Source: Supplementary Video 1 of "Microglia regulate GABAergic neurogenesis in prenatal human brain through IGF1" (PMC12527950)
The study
The authors ask whether and how microglia affect the development of GABAergic interneurons in the human medial ganglionic eminence (MGE). They use human brain tissue and MGE organoids grown from human pluripotent stem cells. Organoids do not make their own microglia, so microglia induced from human embryonic stem cells (iMG) are added at 4 weeks of age.

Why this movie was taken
To watch the added microglia and MGE-lineage cells live in the same organoid, about 6 weeks old, 2–3 weeks after iMG were added. No drug treatment is mentioned for it. Red: iMG labelled with tdTomato. Green: NKX2.1-GFP, marking MGE progenitors and their immediate progeny. One panel; each frame is a maximum-intensity projection of a confocal z-stack, taken every 5 min at 37 °C and 5% CO2. The printed clock (hours:minutes) runs from 00:00 to 09:25. Scale bar 20 µm.

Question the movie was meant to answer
What do the red and green cells each do over several hours, and how, if at all, does their behaviour relate when they are near each other?

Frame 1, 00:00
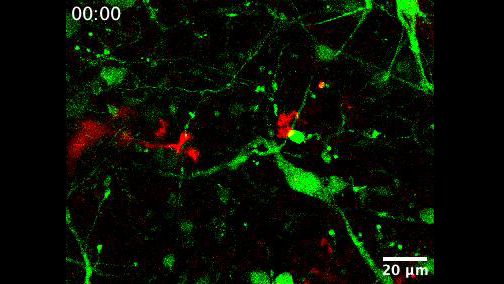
The MGE organoid is a culture of ventral forebrain tissue in which NKX2.1-expressing progenitors produce young GABAergic neurons. NKX2.1-GFP fills these progenitors and their immediate progeny. The organoid makes no microglia of its own, so every tdTomato cell descends from the iMG added 2–3 weeks earlier. In developing brain, microglia survey with motile processes, engulf debris and dying cells, and release factors that can act on progenitors and neurons. The movie asks which of these behaviours appear here, and whether MGE cells respond.

At the start, GFP cells are already elongated. One has a spindle-shaped soma about 20 µm long, with a thick, branching process on one side and a long process on the other, which fits either a young neuron or a radial-type progenitor; the thin, beaded neurites around it look more clearly neuronal. A microglial cell extends a process tens of micrometres from its soma, ending in short, blunt branches beside a beaded GFP neurite, a shape that suits surveillance. A second, compact tdTomato structure, perhaps another cell or a process tip whose soma lies outside the stack, abuts a bright, rounded GFP body about 8 µm across. That body could be a small soma, a swelling or a dying fragment. Their overlap suggests contact, but a projection can superimpose separate depths, and one frame cannot show engulfment.

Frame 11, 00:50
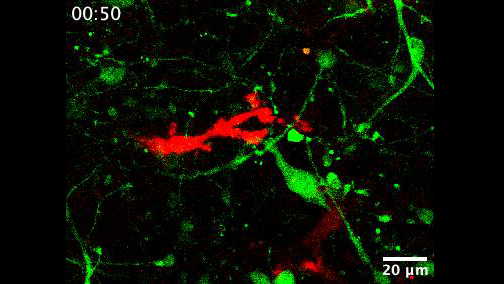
The microglial cell turns out to be migrating as well as surveying. Its branched leading process advances about 30–35 µm toward the spindle-shaped MGE cell in the first 25 minutes, then largely stalls while individual lobes extend and retract. The soma follows a similar distance, as expected if actin-driven protrusions explore first and contractility then pulls the body up. One lobe overlaps the MGE cell's branching process from 00:20 to 00:30, withdraws by 00:35, and returns beside it by 00:50, which suggests repeated sampling; the MGE cell's soma stays put.

The compact tdTomato structure shrinks and shifts, while the rounded GFP body remains, so there is no sign of engulfment there. Another microglial cell, dimmer and probably deeper, comes into view and reaches toward the spindle cell's opposite end.

Farther away, an MGE cell migrates into the field. The growth-cone-like tip of its leading branch advances about 25 µm between 00:40 and 00:50, and its soma, at first beyond the field's edge, then moves in behind toward a branch point. Extending a branch first and moving the soma afterwards resembles the nucleokinesis of migrating interneurons, with no visible microglial contact.

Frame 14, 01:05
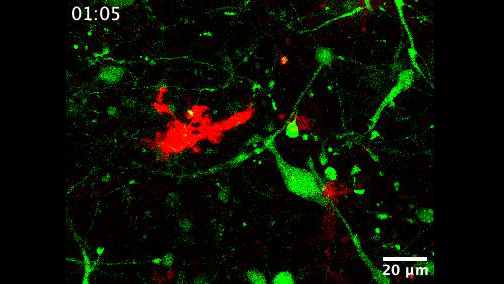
The main microglial cell makes its clearest apparent contact with the spindle-shaped MGE cell, then lets go. At 00:55 one branch narrows and ends in a flared tip over the branch point of the MGE process; five minutes later this roughly 20 µm branch is gone. Such fast retraction fits brief sampling rather than stable adhesion, and the MGE cell keeps its shape and position.

The microglial cell then shifts protrusion toward its soma, probably by redirecting actin assembly. Curled lobes sprout there as the leading process shortens, and by 01:05 they overlap a small, stationary GFP fragment. Their cup-like form suggests attempted uptake, but internalisation is unproven. The second microglial cell now reaches the spindle cell's opposite end and extends a thin process toward neighbouring GFP fragments.

The distant MGE cell moves another 13 µm or so. Its soma elongates, enters one branch and leaves the neurite behind the junction, strengthening the case for nucleokinesis, still without visible microglial contact.

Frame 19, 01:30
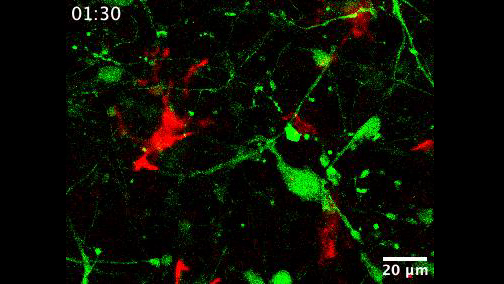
The main microglial cell gives up its single leading process and becomes multipolar, so it now surveys in several directions while its soma stays roughly in place. The process toward the spindle-shaped MGE cell collapses within five minutes, and new branches grow on the opposite side. By 01:30 thin arms radiate from a slimmer body, probably because actin and membrane have been redistributed. The GFP fragment it had overlapped remains outside and unmoved, so the earlier hint of uptake is not supported there.

The second microglial cell withdraws its tip from the fragments by the spindle cell and thickens farther along that cell's process. A third extends a slender arm of about 25 µm from 01:20 to 01:30, overlapping a small GFP soma: probably new sampling, with no clear response yet.

The migrating MGE cell pauses for about 10 minutes, then its soma advances about 25 µm in 15 minutes toward the fragments by the spindle cell. This pause-and-jump rhythm fits saltatory nucleokinesis; no microglial cell visibly touches its soma.

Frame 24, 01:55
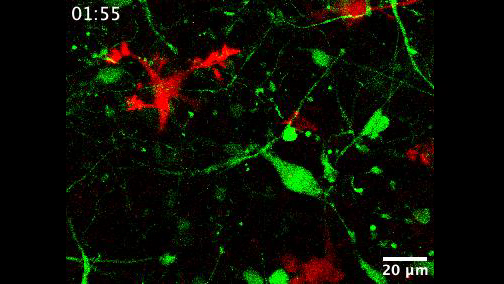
The main microglial cell turns its multipolar survey into directed movement: its body shifts roughly 18 µm away from the spindle-shaped MGE cell while the arm on the near side of its old position collapses into a tapering rear. Two arms at the new front thicken, probably because they gain adhesion and actomyosin pulls the body after them. One tip reaches beaded neurites beside a dim GFP soma at 01:40, is gone at 01:45 and returns by 01:55, again suggesting repeated sampling. A tip on the other arm forms a ring at 01:50, with no visible GFP cargo, then opens into branches.

The other contacts also end. The third microglial cell drops its arm from the small GFP soma within five minutes, and that soma persists. The second withdraws from the spindle cell by about 01:45, leaving a faint strand. The swelling at that end of the MGE cell then slims, which could be a response or coincidence.

The migrating MGE cell pauses, its soma more compact, still without visible microglial contact.

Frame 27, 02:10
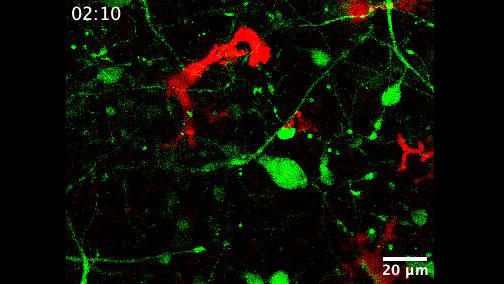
The main microglial cell turns toward one of its two front arms, showing that the other was provisional. By 02:05 it has withdrawn both arms near the dim GFP soma, which persists, and its body swings about 7 µm along the remaining arm, which thickens and lengthens. Probably one protrusion keeps its adhesions while actomyosin retracts the others. The new front curls around an opening with no visible GFP: a folded lamella, or a cup around unlabelled material. A branched process simultaneously grows from its rear toward the spindle-shaped MGE cell, so migration does not stop surveillance.

The migrating MGE cell reverses. Its soma elongates at 02:05, then rounds up about 15 µm farther from the spindle cell, leaving beaded remnants of its former leading process. No microglial cell visibly touches it, so contact is not needed to explain the turn.

The spindle cell now shortens, thins its rear process and shifts roughly 6 µm toward its branch point, perhaps beginning nucleokinesis or the somal shift that some progenitors make before mitosis. Elsewhere, a GFP neurite tip advances about 1 µm per minute, as expected of a growth cone, without microglial contact.

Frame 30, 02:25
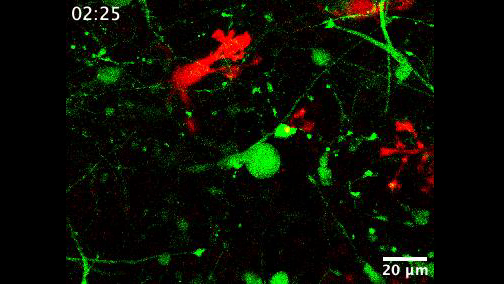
The spindle-shaped MGE cell translocates its soma and rounds up, which now points to approaching mitosis more than to neuronal nucleokinesis. Its body moves about 13 µm to the branch point, loses its tapered rear and becomes almost spherical, while the process base ahead thickens. Cortical actomyosin probably drives both the shift and the rounding; a compact pause during migration, or rounding under stress, remains possible. The main microglial cell's nearest process shrinks meanwhile, so its sustained contact is not required. A tdTomato spot does appear over the neighbouring bright GFP body at 02:25: contact, uptake or projection overlap are all possible.

The other migrating MGE cell commits to its reversal. A growth-cone-like tip advances 6–9 µm per five minutes, its branch thickens, and the soma follows about 12 µm while the trailing process shortens.

The main microglial cell opens its curled front into ruffling lobes, favouring a folded lamella over a cup, and its body thickens without clear advance. Another microglial cell extends new bulb-tipped arms, continuing surveillance.

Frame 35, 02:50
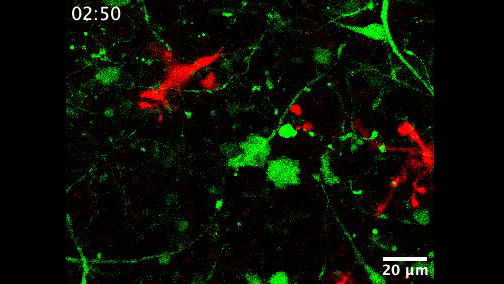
The spindle-shaped MGE cell divides, so its soma shift and rounding were a progenitor's entry into mitosis. It stays a sphere about 16 µm across until 02:40; by 02:45 two daughters lie side by side, blebbing as cells often do when the actomyosin cortex contracts during cytokinesis. By 02:50 they are apart; one stays by the process, which it probably inherits, while the other has none visible. A somal jump just before division resembles the "jump and divide" mitotic somal translocation of cortical outer radial glia (PMC7467727), suggesting a related progenitor, though its type and the daughters' fates are unknown.

No microglial cell visibly touches it at division; the main cell's process toward it fades beforehand. The tdTomato spot over the neighbouring GFP body is gone by 02:50 and the body persists, favouring overlap or brief contact over engulfment.

The main microglial cell repolarises, thinning its lobed front and ruffling at the opposite end. The migrating MGE cell's soma jumps about 22 µm by 02:35, although tdTomato from another cell overlaps its leading process at 02:30, so that brief apparent contact does not block the jump; it then pauses.

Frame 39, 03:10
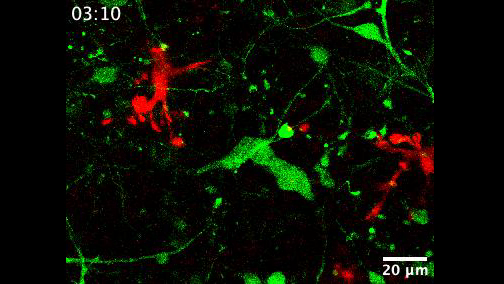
The two daughter cells leave mitosis and regain polarity. Until 02:55 they remain rounded and irregular; by 03:00 both elongate, and by 03:10 the blebs have gone. One tapers into a process extending about 12 µm beyond its body while keeping the older process toward the bright GFP body; its sister becomes a spindle about 25 µm long, pointing the opposite way. Falling mitotic kinase activity probably lets cortical tension relax and adhesions and microtubules rebuild. They now touch or overlap, perhaps still joined by a midbody bridge. Similar GFP in both reflects shared inheritance and does not reveal fate.

The main microglial cell withdraws one side arm by 03:05 and sends out a thin, bulb-tipped process of about 20 µm. It points toward the daughters but stops some 15 µm short, so attraction is only a possibility, and both daughters spread without visible microglial contact. Its opposite end overlaps a small GFP fragment, while tdTomato again overlaps the bright GFP body by 03:10: renewed sampling, without demonstrated uptake.

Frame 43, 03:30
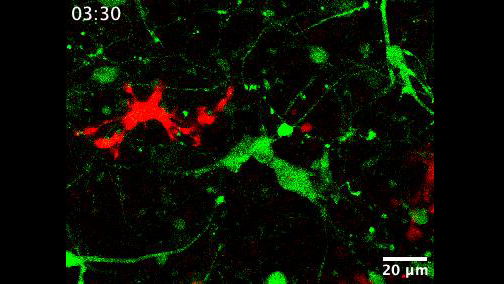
The main microglial cell commits to the end that was ruffling at 03:10. Lobes spread there first, the body follows by about 20 µm by 03:25, back past where it came from, and the rear arms shorten or disappear, consistent with actin-driven protrusion followed by contraction. It then becomes star-shaped, with a lobed arm reaching about 30 µm toward the daughters' side but not visibly touching them. The GFP fragment at its former end now looks like a neurite tip, left intact as the microglial cell withdraws; the bright GFP body also persists, without its earlier overlap, so uptake is again unsupported.

The daughters stay in place and become more distinct as the junction between them narrows. Each extends its outer process, the lower one a thin new strand, so polarity continues to rebuild without microglial contact.

Near the branched neurites, an MGE cell, probably the earlier migrating one, moves its soma about 16 µm into the junction, mostly after 03:20. This resumed nucleokinesis also occurs without visible microglial contact.

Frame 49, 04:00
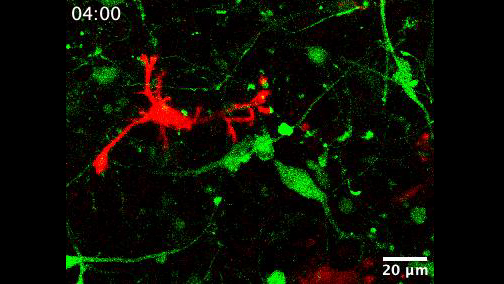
The main microglial cell keeps its soma nearly in place while extending its reach, now to the MGE daughters themselves. Its arm toward them rebuilds from 03:40 into a branched process. One branch appears to touch the daughter beside the bright GFP body at 03:55, then pulls back several micrometres by 04:00 as other tips overlap small GFP fragments. This is the first apparent contact since division, and the daughter stays intact, which fits brief sampling. Meanwhile two opposite arms consolidate into one about 35 µm long, and another shoots out after 03:50, probably as actin and membrane shift between protrusions.

The daughters now separate visibly: a gap opens from about 03:45, before that contact, so separation needs no microglial touch. Abscission is likely but unproven. The farther daughter slims into a spindle and its outer process thickens and lengthens, as expected of continued repolarisation.

The MGE cell at the neurite junction advances its soma about 10 µm into one branch as the others thin, consistent with nucleokinesis and branch selection.

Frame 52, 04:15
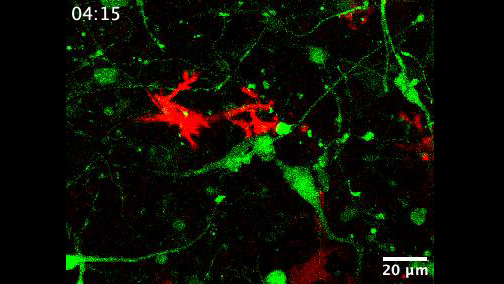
The main microglial cell gives up its far side and commits to the arm facing the MGE daughters. The opposite arm, about 35 µm long, collapses to short spikes by 04:10 while the body shifts roughly 9 µm toward the daughters, probably as rear adhesions release and actomyosin contracts. The arm ahead branches more densely. One tip overlaps the daughter beside the bright GFP body at 04:10; by 04:15 it has pulled back and another lobe abuts the bright body. Both targets persist, so this still fits brief sampling.

A small GFP fragment comes to lie within the microglial outline, but the fragment hardly moves while the cell body advances over it, so passage above or below is as plausible as uptake.

A deeper microglial cell shows a thin process of about 25 µm along the farther daughter's outer process at 04:15; that daughter stays largely in place. The migrating MGE cell's soma advances about 7 µm, still without visible microglial contact.

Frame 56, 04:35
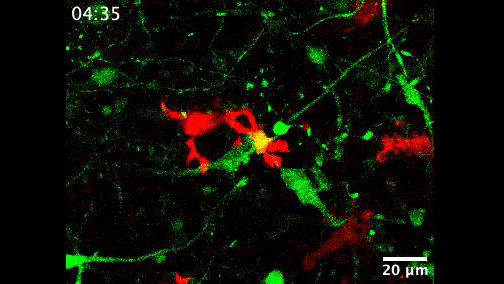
The main microglial cell turns brief sampling into its longest apparent contact yet with an MGE daughter. From 04:20 its arm stays across the swollen part of the daughter beside the bright GFP body, and new lobes spread past it toward the sister. A second arm grows from the soma and holds against the daughter's outer process. Probably these protrusions stabilise by adhesion while actomyosin retracts the rear: the back arms collapse and the soma advances about 9 µm. The daughter's swelling narrows but the cell persists, so embrace or overlap fits better than engulfment. The bright body, overlapped at 04:30, is free and intact by 04:35.

The small GFP fragment stays put as the microglial soma moves past it, which argues against uptake.

The deeper microglial cell moves roughly 20 µm to the farther daughter's outer process, whose distal stretch fades or retracts meanwhile. That may be a response, coincidence or loss from the imaged depth.

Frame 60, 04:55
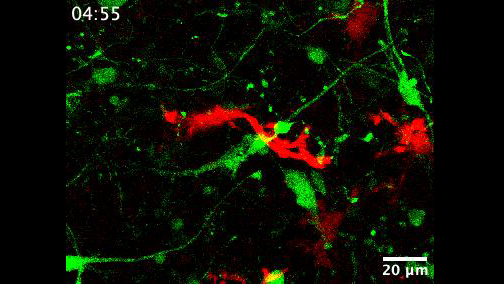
The main microglial cell turns its long hold on the MGE daughter into a path onward. Its second arm leaves the daughter's outer process by 04:40. Lobes beyond the swelling spread into a ruffled fan by 04:45, and by 04:50 the fan resolves into two branches, one reaching nearly 20 µm farther to GFP fragments. Probably broad actin-rich ruffling explores first, then the branches finding adhesion persist. The soma stretches after them. Overlap with the daughter narrows to a thin neck, and the cell remains intact. The bright GFP body, overlapped at 04:45, also persists, so there is still no evidence of engulfment.

The farther daughter becomes more compact and its outer process shortens or fades after 04:40, as the deeper microglial cell moves up against that end. This repeated association makes a contact response more plausible, but repolarisation or loss from the imaged depth could explain it.

The migrating MGE cell meets another microglial cell. At 04:50 a tdTomato lobe overlaps its leading process just ahead of the soma, and by 04:55 that stretch is thinner, from retraction or chance. Elsewhere, tdTomato first overlaps a separate GFP soma at 04:55, and a growth cone advances about 7 µm without visible microglial contact.

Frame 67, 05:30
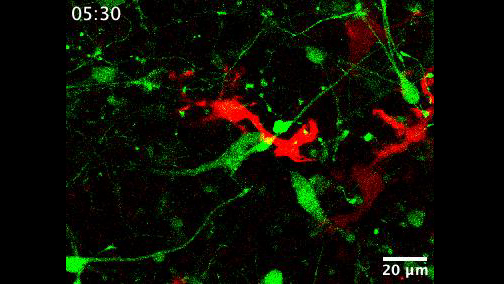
The main microglial cell now holds one anchor while exploring beyond it. Its neck stays over the swollen end of the MGE daughter for the whole 35 minutes, but the arm past it is remodelled: two branches merge by 05:10, spread into a broad ruffle toward the sister by 05:20, then become a hooked lobe about 8 µm short of the former reach. Probably adhesion holds the neck while actin turns over at the tip. The daughter and bright GFP body persist. A dark gap in the daughter's swelling could be a GFP-poor region or a space between its processes; uptake remains unsupported.

The deeper microglial cell slides a thin process along the farther daughter at 05:05, then moves its body roughly 25 µm away, leaving an arm at the daughter's tip. That daughter tapers and re-extends by 05:20, so any inhibitory effect of contact is brief or absent.

The migrating MGE cell loses its leading process. With tdTomato lobes still against it, the process shrinks to a stump by 05:10 and is largely gone by 05:20, while the soma holds still. A contact response is plausible, but a growth cone elsewhere retracts about 8 µm without visible microglial contact, so processes also withdraw on their own. The GFP soma overlapped at 04:55 survives its release.

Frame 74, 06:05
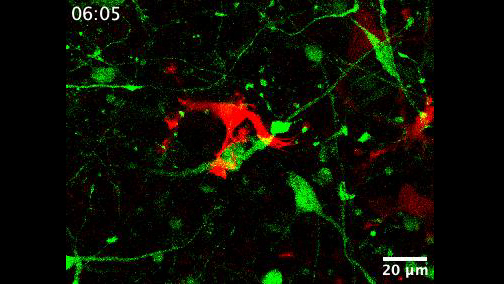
The main microglial cell moves its effort from beyond the MGE daughter onto the daughter's body. Lobes past the neck keep ruffling until 06:00, briefly overlapping the bright GFP body, which persists, then collapse to thin spikes by 06:05. From 05:55 to 06:05 a new arm of about 25 µm grows from its soma and crosses the daughter, ending in a flared lobe beyond it. With the neck retained, two arms now bracket the daughter, probably as actin and membrane are redirected. This is the most extensive apparent contact so far, but the daughter remains, so embrace or projection overlap is safer than uptake.

The farther daughter broadens and by 05:35 has re-extended a process of 15–20 µm while the deeper microglial cell is still withdrawing, further weakening the case for lasting inhibition. A growth cone, probably of a neurite from beyond the field, reaches this process by 05:50 and climbs almost 30 µm past it by 06:05, so the longer shaft beyond the junction is probably not the daughter's own.

The migrating MGE cell, having lost its leading process against a microglial cell, reverses about 20 µm by 05:55. Contact repulsion is possible, but its soma ends beside a dim, deeper tdTomato cell, and an earlier reversal needed no visible contact.

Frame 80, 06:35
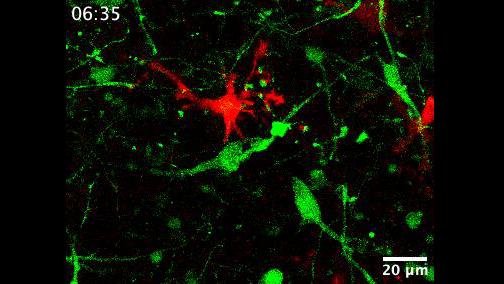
The main microglial cell ends its long engagement with the MGE daughter and switches to surveying the opposite side. The old neck's far tip goes by 06:10, but the arms are replaced rather than simply withdrawn: until 06:25 one runs along the daughter's outer process and another crosses the cell with a bulbous tip. Both then collapse within ten minutes. Meanwhile a process grows to about 40 µm on the far side, and new branches weave among GFP fragments, probably as actin and membrane are redirected.

Once uncovered, the daughter keeps its soma and both processes, and the bright GFP body persists. This strongly argues against engulfment of the whole cell, although nibbling or signalling at contact would not be visible.

The migrating MGE cell turns again: its soma moves about 11 µm back toward the microglial cell it had left, mostly by 06:15, while their processes overlap, which weakens simple contact repulsion. The farther daughter slims slightly but stays put. The growth cone beside it climbs until 06:20, at about 1.5 µm per minute overall, then withdraws roughly 16 µm by 06:35, another neurite reversal without visible microglial contact.

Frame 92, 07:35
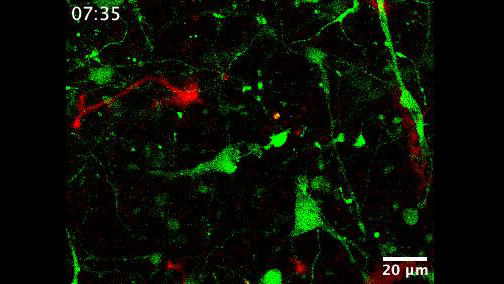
The main microglial cell turns its far-side survey into migration away from the MGE daughter. Its soma moves about 18 µm, mostly by 06:55, while the rear branches collapse. One long arm remains, and its tip advances about 15 µm in the last ten minutes, probably as actin growth outpaces a now nearly stationary body. The GFP fragments it had woven among are still there, so bulk clearance is not seen. A small body carrying both signals drifts through the tissue: GFP cargo in a microglial fragment, or autofluorescent debris.

After contact ends, the daughter keeps its soma, but its link to the bright GFP body thins to a beaded strand. Retraction, a delayed contact effect or loss from the imaged depth could explain this.

The farther daughter changes from spindle to triangular with several short processes, beginning as a deeper microglial cell approaches its outer process; intrinsic repolarisation is equally plausible.

The MGE cell beside another microglial cell advances its soma about 14 µm, mostly by 07:05, despite prolonged overlap, so apparent contact does not block migration.

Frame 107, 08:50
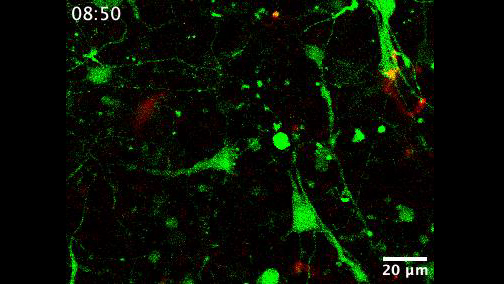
The MGE cell that had advanced beside another microglial cell now reverses, so apparent contact neither guarantees nor prevents progress. By 08:10 tdTomato processes lie on both sides of its soma; from about 08:20 its distal process thins to a faint thread and its leading end turns blunt. Between 08:40 and 08:50 the soma draws back about 10 µm as the shaft behind thickens, with tdTomato overlapping it. Probably adhesions failed and actomyosin drew the cell back. Contact repulsion is plausible, but an earlier reversal needed no visible contact, and engulfment is not shown.

The main microglial cell shifts its body about 18 µm along its former arm, replacing that arm with short lobes. By 08:40 it is dim and smooth, more likely leaving the imaged depth than dying.

Without visible microglial contact, a second GFP strand appears along the farther daughter's flank and reaches the bright GFP body by 08:05 as the shaft below thickens. It is probably a passing neurite using the daughter as a track, so the thickening need not be the daughter's own growth. The bright body parts from the first daughter's strand by 07:40, moves about 11 µm toward the sister by 07:45 and partly back by 07:55, ragged at times and compact by 08:40. It may be a small motile cell, or a blebbing dying one, but no microglial cell visibly clears it.

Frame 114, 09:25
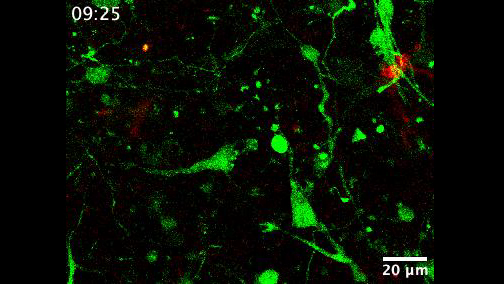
The MGE cell beside another microglial cell completes its retreat, then explores again. Its soma draws back a further 15 µm by 09:00, clear of the tdTomato lobes, becomes compact and stays there to the end. From it a narrow process still passes the lobes by 09:00, and between 09:15 and 09:25 its tip reorients into an arm of about 10 µm. Contact repulsion of the soma is plausible, but the process keeps growing through the same lobes, so any repulsion is incomplete. Local steering and ordinary growth-cone exploration would look alike.

Beside the farther daughter, the flanking strand withdraws by about 09:05, while a process from the daughter's own tip now reaches the bright GFP body. A side arm then leaves the thick distal shaft and grows from about 9 µm at 09:05 to almost 40 µm by 09:25, passing below the daughter's soma with a flared tip. It continues the thick shaft, whereas the link to the daughter is thin, so a passing neurite re-extending in a new direction is at least as likely as branching by the daughter. No microglial cell visibly touches it.

The main microglial cell fades further, and the bright GFP body remains uncleared. Over the movie, microglia repeatedly sample MGE cells without demonstrated whole-cell engulfment, while MGE cells divide, migrate and extend processes, often untouched. Secreted signals would be invisible here, so this movie cannot establish or exclude microglial influence.

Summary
In this MGE organoid, added microglia explore with short-lived, probably actin-driven protrusions and move when one is stabilised and the others retract. NKX2.1-GFP progenitors and young neurons divide, migrate and extend processes around them. The main microglial cell advanced and touched or overlapped a spindle-shaped MGE cell (00:20–00:55), became multipolar by 01:30, moved off and turned by 02:10, and came back by 03:25. The MGE cell shifted its soma, rounded up and divided by 02:45, without visible microglial contact at division. Its daughters repolarised from 03:00 and visibly separated from about 03:45.

The microglial cell then sampled one daughter (03:55–04:15) and kept changing arms over it until about 06:30. That daughter survived its release. The microglial cell moved away by 07:35 and faded after 08:40, probably leaving the imaged depth. Elsewhere, a migrating MGE cell moved in steps and reversed several times, with and without apparent microglial contact. The farther daughter became triangular, while GFP strands, probably passing neurites, grew and withdrew along it.

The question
The movie answers this partly. It shows what each population does: tdTomato microglia extend, retract, reverse and migrate, while NKX2.1-GFP cells divide (02:10–02:50), repolarise, migrate and grow processes. Their relationship is repeated close association, brief at 00:20–00:30, 00:55 and 03:55 and lasting about two hours from 04:20; 05:30 and 06:05 show it best. The engaged daughter remains at 06:35 and 09:25, so whole-cell engulfment did not occur. One migrating cell lost its leading process while tdTomato lobes overlapped it (04:50–05:20) and then retreated about 20 µm; it retreated about 25 µm under overlap at 08:40–09:00. That fits contact repulsion, but the same cell reversed without contact at 02:05 and advanced under overlap before 07:05. Division also happened without visible contact, although in developing cortex microglia are known to touch dividing progenitors (PMC8501267). Projection cannot prove membrane contact, and there is no microglia-free comparison, so the movie neither establishes nor excludes an effect on MGE development, including one through secreted factors.

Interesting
The MGE cell moved its soma about 18 µm to its branch point before dividing (02:00–02:45). This resembles the mitotic somal translocation of cortical outer radial glia (PMC7467727) and may mark a basal progenitor. I am confident of the division, moderately of the cell type. Imaging with a nuclear label, then staining for HOPX, SOX2 and DCX, and myosin II inhibition would test it.

Microglial attention was unequal: one daughter was held for hours, while the sister drew only passing visits from a deeper cell. This could reflect a surface cue, inherited fate or simply proximity. Confidence in a cue is low. Tracking many sister pairs, with membrane labels and fate staining, would separate these.

The bright, rounded GFP body was repeatedly overlapped but never cleared. At 07:35–07:55 it parted from the daughter's strand, moved about 11 µm and partly back, looked ragged, and was compact again by 08:40. It may be a small motile cell without an "eat-me" signal, or debris the microglia did not take up. Confidence is low. Annexin V, caspase and lysosomal reporters in single optical sections would distinguish these.

